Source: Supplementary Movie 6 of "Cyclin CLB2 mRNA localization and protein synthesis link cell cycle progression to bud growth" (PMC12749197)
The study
The authors image the mRNA and protein of CLB2, a B-type cyclin needed for mitosis, in single budding yeast cells (Saccharomyces cerevisiae), and test whether a short structured element in the mRNA, called a ZIP code, matters for the mRNA, the protein and the cell cycle.

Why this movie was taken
It is one of a set of live protein movies; the others show wild type, she2 and she3 cells. Here the cells are the ZIP-code mutant: bases in the CLB2 coding sequence are changed to disrupt the predicted RNA structure while the amino acid sequence stays the same. Clb2 is tagged at its own gene with yeGFP (green). The bud neck protein Cdc10 is tagged with mCherry (magenta) and is used to follow budding, division and parent-offspring pairs. Brightfield is grey. Single merged panel; cells grow on agarose medium at 30 °C. One acquisition every 5 min; the printed clock runs from 00:00 to 05:35 hrs. Scale bar 5 µm.

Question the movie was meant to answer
In growing ZIP-code mutant cells, where and when is Clb2 protein signal seen, how strong is it, and how does it relate to budding and division?

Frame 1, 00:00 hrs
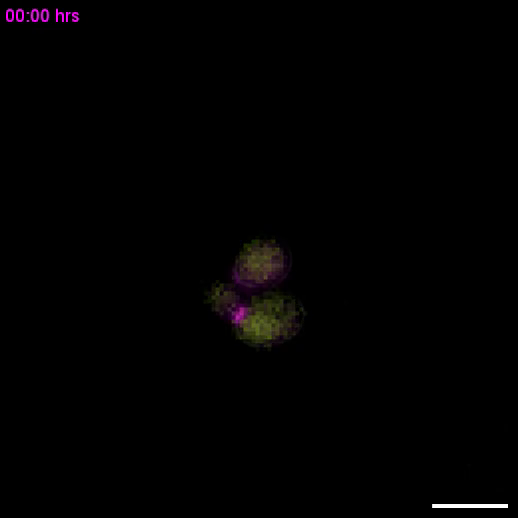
Two budding yeast cells begin the movie at different cell-cycle stages. The larger is a mother carrying a bud, with Cdc10, a septin, concentrated at the neck between them, so it is past Start. Only the bud's faint fluorescence, about 2 µm across, shows because brightfield is almost black here, so the bud itself may be larger. Its neighbour shows no bud and no Cdc10 focus at a neck, only faint signal along its edge, which fits G1, although a bud out of focus can't be excluded.

In wild-type yeast, CLB2 is transcribed in G2/M. Clb2 binds Cdk1, accumulates mainly in the nucleus and drives mitosis, then is destroyed through APC/C from anaphase into mitotic exit. CLB2 mRNA carries a ZIP code read by the She2–She3 transport machinery, which moves it into the bud. Here that RNA structure is disrupted but the protein sequence is intact, so any change in Clb2 timing or amount should trace to the mRNA.

The mother already holds a distinct Clb2-yeGFP patch on the neck side of its body, probably nuclear Clb2, which would place it in G2 or early mitosis. The dim, diffuse signal in the bud and the unbudded cell may be largely autofluorescence. The test is whether the mother's patch disappears with division and rises again in the next cycle.

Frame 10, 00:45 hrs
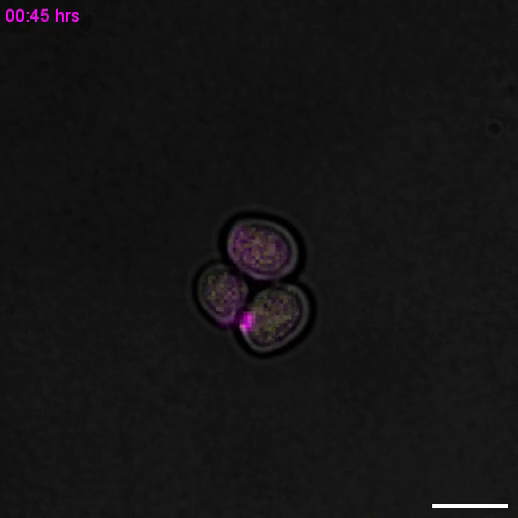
The mother and bud appear to have passed through anaphase and left mitosis. At 00:05–00:10 the mother's Clb2-yeGFP was at its brightest, its patch moving from beside the neck to deeper in the body. By 00:15 there was one patch in the bud, by then about 3 µm across, and a weaker one on the mother's far side, as expected if the nucleus divided through the neck. Both faded by 00:20 and were indistinguishable from background by 00:30, fitting APC/C-driven destruction. The unbudded cell dimmed too, so bleaching or display scaling may contribute, but would not explain the patch's redistribution.

Cdc10 at the neck weakened around 00:20–00:30, probably as the septin ring split and disassembled at cytokinesis. At 00:45 a compact, brighter Cdc10 focus sits on the mother's side of the old neck, probably marking its next, adjacent bud site. The daughter has no comparable focus, and the neighbour has enlarged without a visible bud, so both are probably still in G1.

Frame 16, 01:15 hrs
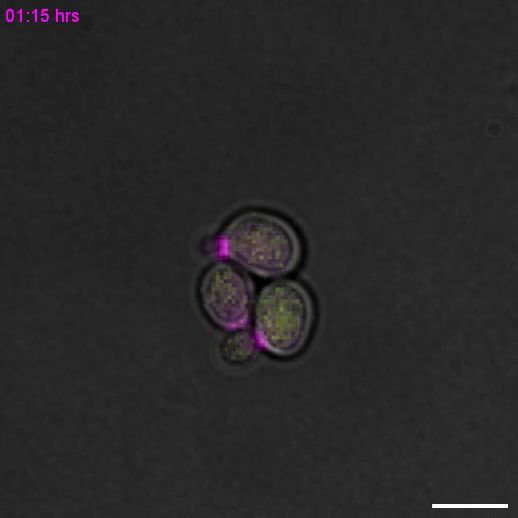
The mother has started a new cycle and is now building Clb2 again. Her Cdc10 focus did mark the next bud site: a bud emerged there by about 00:55 and is now roughly 2 µm across, with Cdc10 at its neck. Clb2-yeGFP rose in the mother from about 01:05, some 10 minutes after budding, and is now strongest in a broad central area, probably including the nucleus, though no sharp nuclear edge is resolved. The bud's signal is much weaker. The other cells brightened far less, so display scaling alone cannot explain the rise. It fits renewed CLB2 expression with APC/C-Cdh1 switched off, so this mutant mRNA still supports cell-cycle-timed protein accumulation.

The neighbour passed Start too, budding at about 01:05; its neck Cdc10 appears only at 01:15, probably a focus effect because septins normally assemble before budding. The daughter remains unbudded, consistent with the longer G1 typical of small daughters. The Cdc10 band at her old division site could be a remnant of cytokinesis or the start of her own bud site.

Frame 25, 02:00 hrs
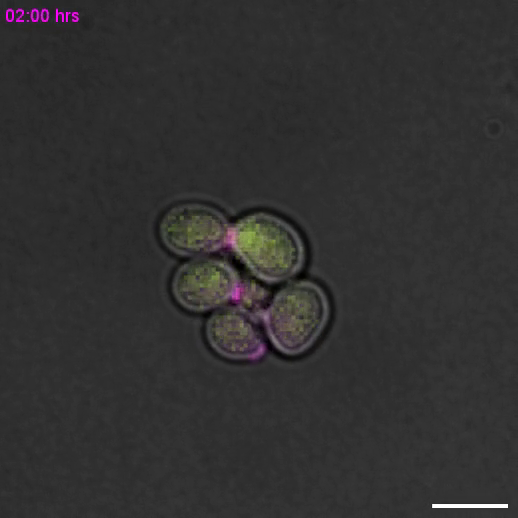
The three older cells are now in different cell-cycle phases, and Clb2-yeGFP follows each cell's own phase. The mother completes her second mitosis: at 01:30 her bud is about as bright as she is, probably because a divided nucleus carried Clb2 in, and by 01:40 both have dimmed, fitting APC/C-driven destruction. Her neck Cdc10 then weakens, and mother and bud look separate by 02:00. Her anaphases are therefore about 75 minutes apart.

The neighbour brightens over the same period, so display scaling or bleaching cannot explain both. Its bud grows to about 4.5 µm, while Clb2 has stayed strongest beside the neck since 01:40, probably in a nucleus positioned for anaphase, which is not yet evident.

The first daughter gathers Cdc10 into a bright focus at 01:25 and buds there by about 01:35, some 40 minutes after her mother; Clb2 is rising in her by 01:45. The new daughter's Cdc10 patch could be a remnant or a new site. Disrupting the ZIP code has not abolished Clb2's rise and fall.

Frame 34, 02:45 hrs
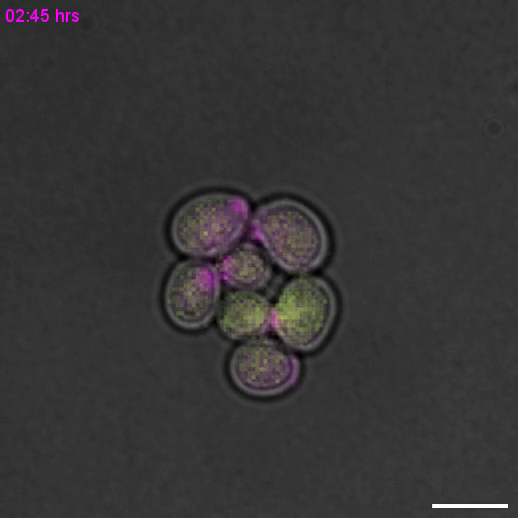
Two mitoses finish here almost in step. At 02:20, Clb2-yeGFP in the neighbour and its bud has shifted from beside the neck into a separate mass in each body, and the first daughter and her small bud also show two patches from 02:15. Both patterns fit nuclei divided in anaphase. By 02:30 all four bodies are dim, so most Clb2 disappeared within 10 minutes, probably through APC/C-driven destruction. The mother brightens meanwhile, arguing against a global imaging change. The neighbour took about 75 minutes from budding to anaphase, against roughly 40–45 in the first daughter, so the length of the budded period varies between these cells.

Cytokinesis follows: neck Cdc10 resolves into foci on opposite cells by 02:45, and the pairs shift apart. The mother rebuds beside her old division site: an out-of-focus bud begins to show at about 02:05 and is plain by 02:20, and her Clb2 rises from about 02:15. It is concentrated beside the neck by 02:35–02:40, with signal in the bud at 02:40–02:45. She is probably near anaphase, although separated nuclei are not resolved. Her second daughter stays unbudded with low Clb2, probably in G1.

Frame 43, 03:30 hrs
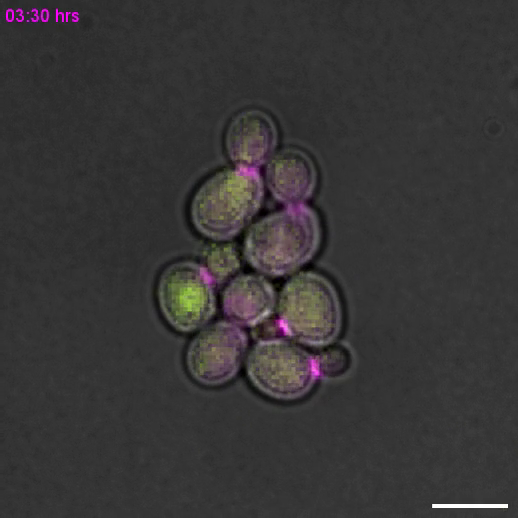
The colony is desynchronising as Clb2 peaks and falls on each cell's own schedule. The mother finishes a third mitosis: at 02:50 her bud holds a distinct Clb2 patch while she dims, and both are low by 03:00, roughly 80 minutes after her previous anaphase. She rebuds by 03:30, with strong neck Cdc10.

The neighbour and its large daughter bud within about 5 minutes of each other (02:50–02:55), as expected if a daughter born large needs little G1 growth. The neighbour builds Clb2 to a modest peak at 03:15–03:20; at 03:25 one patch lies in the bud and another at the mother's far end, and both are gone by 03:30, fitting anaphase and then APC/C-driven destruction only about 35 minutes after budding. Its daughter now has Clb2 beside the neck. The second daughter buds only around 03:10–03:15, some 100 minutes after her birth mitosis. The smaller newborns remain unbudded.

The first daughter, rebudded by 03:00, now has an intense, compact Clb2 mass, probably nuclear, while her bud stays dim. The mutant mRNA can therefore support strong accumulation in the mother body, but peak height varies between cells.

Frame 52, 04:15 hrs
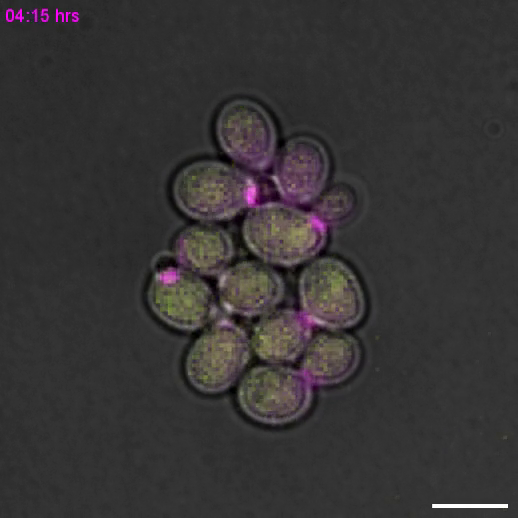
Four budded cells pass their Clb2 peaks in this interval, each losing the signal around the time it leaves mitosis. In the neighbour's large daughter, a small spot enters the bud at 03:35 and the bud holds a strong patch at 03:40, probably the nucleus inherited at anaphase; by 03:45 it is dim, so most Clb2 vanished within five minutes, fitting APC/C-driven destruction.

The first daughter's intense mass shifts away from the neck as her bud brightens. She dims by 03:45, while the bud still holds signal and fades about five minutes later, so the two bodies do not lose Clb2 together. That is about 80 minutes after her last anaphase, and she rebuds by 04:10. The mother and second daughter follow. The second daughter shows Clb2 in both bud and far body at 04:00. The mother peaks at 04:05–04:10, when her patch moves away from the neck and her bud brightens modestly, probably anaphase, although two nuclei aren't clearly resolved. Both are low by 04:20, with most of the fall by 04:15.

The neighbour and its daughter have rebudded beside fresh Cdc10 foci, by 03:55 and about 04:10. Mutant CLB2 thus still supports repeated, asynchronous peaks, with Clb2 seen in both mother bodies and buds.

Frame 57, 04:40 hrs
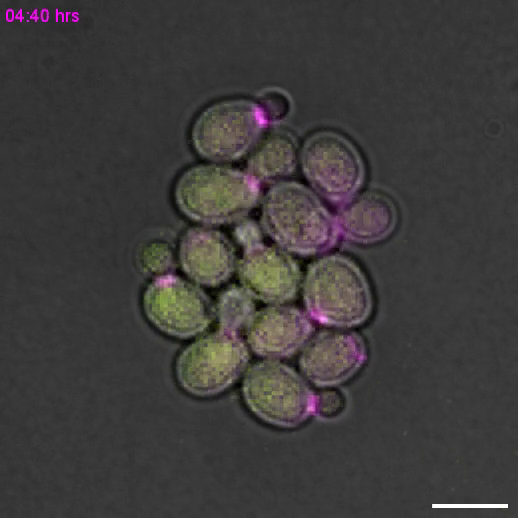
One budded cell completes mitosis here while several others build Clb2, extending the colony's asynchrony. In the neighbour, whose 2.5 µm bud points outward, Clb2-yeGFP strengthens at 04:20 and becomes a compact patch away from the neck at 04:25 as the bud brightens slightly, suggesting anaphase, though two nuclei aren't clearly resolved. Both bodies are dim by 04:35, fitting APC/C-driven destruction, and neck Cdc10 then broadens and weakens, probably as the septin ring splits.

Four other budded cells brighten gradually through the same interval, so that loss is not a global imaging change. Two of them, inside the colony, carry buds that lie out of focus. Clb2 is stronger in the mother bodies, although the first daughter's small bud also carries signal by 04:40. That bud emerged around 04:10 and her Clb2 was already climbing at 04:15, so the rise can begin within about five minutes of budding.

The topmost cell gathers Cdc10 at 04:20 and buds there by 04:30 with Clb2 still low; the second daughter, at the opposite end, rebuds around 04:20–04:25. Mutant CLB2 thus still builds Clb2 from shortly after budding, with the lag differing between cells.

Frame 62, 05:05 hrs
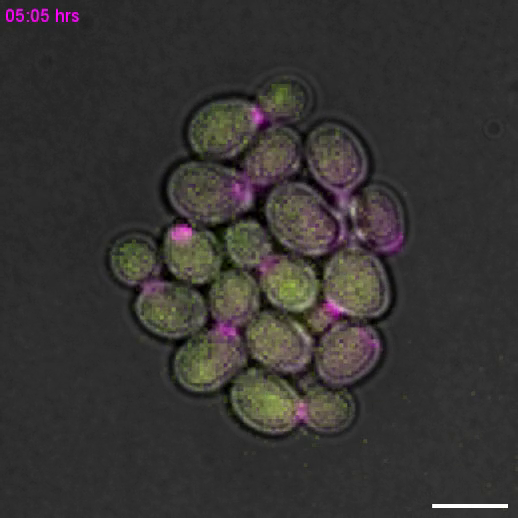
Two more cells complete mitosis here, and at least one other is probably dividing its nucleus. In the neighbour's large daughter, Clb2-yeGFP is strong in the mother body until 04:45, its bud holds a patch at 04:50, and both bodies are dim by 04:55. The first daughter, at the colony edge, follows. Her mother body fades as her bud gains a compact patch at 04:55, some 45 minutes after budding, and the signal has fallen to a low plateau by 05:05. Neck Cdc10 broadens in both pairs, as expected for septin splitting.

In a cell at the colony centre, Clb2 condenses into a probably nuclear mass by 05:00, then weakens as its out-of-focus bud brightens slightly, without clearly resolved separation. A cell below it loses the patch beside its neck by 05:05, keeping signal at its far side, which suggests anaphase. The topmost cell and the second daughter build Clb2 25–40 minutes after budding; the topmost cell's bud already carries a patch.

Meanwhile another cell gathers intense Cdc10 by 05:00 without a visible bud, fitting septin assembly before emergence, and the original mother buds at her bright Cdc10 focus by about 04:55. Mutant CLB2 still gives timed peaks, with bud signal often strongest near division.

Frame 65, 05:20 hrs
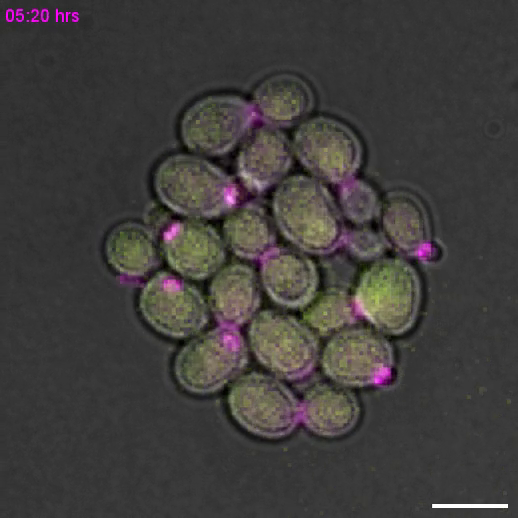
The colony is again split between cells destroying Clb2 and cells starting a new cycle. In the top pair, Clb2-yeGFP is concentrated in the bud at 05:10–05:15, about 40 minutes after budding, then drops by 05:20 as neck Cdc10 broadens. The bottom pair follows a similar course, with a bud patch at 05:10–05:15 and dimming by 05:20; both fit nuclear division, then APC/C-driven destruction. The central cell had already dimmed by 05:10.

The original mother moves the opposite way: her bud enlarges and her Clb2 climbs by 05:15–05:20, mainly in the mother body, 20–30 minutes after budding. Two other mothers on that side have small, dim buds and only slightly more signal beside their necks.

Cdc10 again foreshadows budding. The cell with intense Cdc10 at 05:00 has a bud by 05:15, while two right-side cells compact diffuse Cdc10 into foci and begin budding by 05:20, with Clb2 low. In the left-hand post-mitotic pairs, new Cdc10 foci in the mothers probably mark their next bud sites.

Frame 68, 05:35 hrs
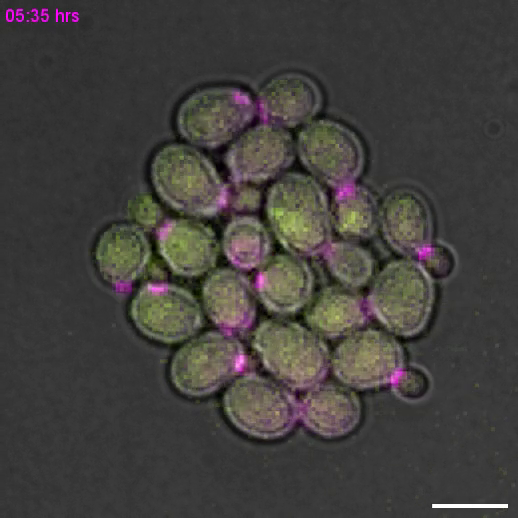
Two pairs pass nuclei into their buds here, and in the faster one Clb2 is already being destroyed. In the original mother's pair, the bud gains an elongated Clb2-yeGFP patch at 05:25 while she dims; the patch compacts at the bud's far side by 05:30 and weakens by 05:35, fitting anaphase followed by APC/C-driven destruction. That is about 35 minutes after budding and some 75 after her last anaphase. In the upper-right pair, Clb2 leaves the mother's neck side and appears in a previously dim bud at 05:30–05:35, as expected for nuclear entry.

The neighbour, now the large central mother, instead keeps strong Clb2, which shifts away from the neck while her bud stays dim. In earlier divisions here such a shift went with anaphase, so she may be dividing with the bud's nucleus out of focus, or her nucleus may only have moved; the movie ends before her signal falls.

New Cdc10 foci mark post-division mothers, and most young buds enlarge with low Clb2, though the cell that budded by 05:15 is already building it. Mutant CLB2 thus sustains cyclic protein peaks to the end, though measuring any deficit requires wild type on the same scale.

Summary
Mutant CLB2 still supports repeated Clb2 protein cycles as two founders, one already budded, grow into a colony of more than twenty bodies, buds included. In each cycle Cdc10 usually gathers at the bud site, a bud emerges, and Clb2-yeGFP then rises, mainly in the mother body and probably in the nucleus. As the nucleus divides or enters the bud, signal appears there, and both bodies typically dim within 5–10 minutes. In wild-type yeast, APC/C drives this destruction. Neck Cdc10 then broadens or splits, and a new focus often marks the mother's next bud site.

The original mother kept a steady rhythm, with probable anaphases near 00:15, 01:30, 02:50, 04:10 and 05:25, about 75–80 minutes apart. The neighbour and first daughter divided almost together near 02:20. Their descendants then lost synchrony: at 03:30 one cell had intense Clb2 while others were low, and by 05:35 Clb2-rich dividing pairs sat beside young, dim buds.

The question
The movie answers where and when clearly in outline, but how strong only partly. Clb2 is low around bud emergence, often rises 5–20 minutes later (01:05–01:15, 04:15, 05:15–05:20), and concentrates in the mother body, often beside the neck (02:00, 03:30). Bud signal appears near division (03:25, 03:40, 05:10, 05:25–05:35) and is lost before or around cytokinesis. Peaks vary from modest (03:15–03:20) to intense and compact (03:30). Without a nuclear marker, nuclear location is inferred. In the study's wild-type movie the brightest Clb2 patches display about twice as bright as here, and those in the she2 and she3 movies are also brighter. That fits weaker mutant peaks, but each is one colony and a shared display scale is not documented, so it does not prove that the mutation lowers Clb2; weak signal near autofluorescence also limits amounts.

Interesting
Bud-to-anaphase time was about 75 minutes in the neighbour's first cycle (01:05–02:20), with Clb2 held beside the neck for more than half an hour, but about 35–45 in the other cycles that could be timed, including the neighbour's own second (02:50–03:25). It was therefore a one-off delay rather than a fixed trait of that cell or of the mutant. Slow Clb2 accumulation is less likely, since Clb2 was already strong by 01:40; a morphogenesis or spindle delay could explain it. I am confident of the difference, not its cause. Tracking many mutant and wild-type lineages with a spindle marker, with and without Swe1, would test this.

Near division, Clb2 often looks stronger in the bud than in the mother (02:50, 03:40, 04:55, 05:10, 05:25), and in the first daughter's division the bud kept its signal about five minutes longer (03:45). The mother-side nucleus may lose Clb2 earlier, or the whole nucleus may briefly enter the bud; focus could also contribute. I am moderately sure of the pattern. Faster z-stacks with nuclear and spindle-pole markers would separate these.

Daughters rebud at very different delays: roughly 80–120 minutes after birth mitosis for several small daughters, but 30–40 for the neighbour's large one. This fits the longer G1 known in small daughters (PMC2756959), with few cells. Measuring birth volume and Whi5 nuclear exit would test it, and whether the mutation alters birth size.

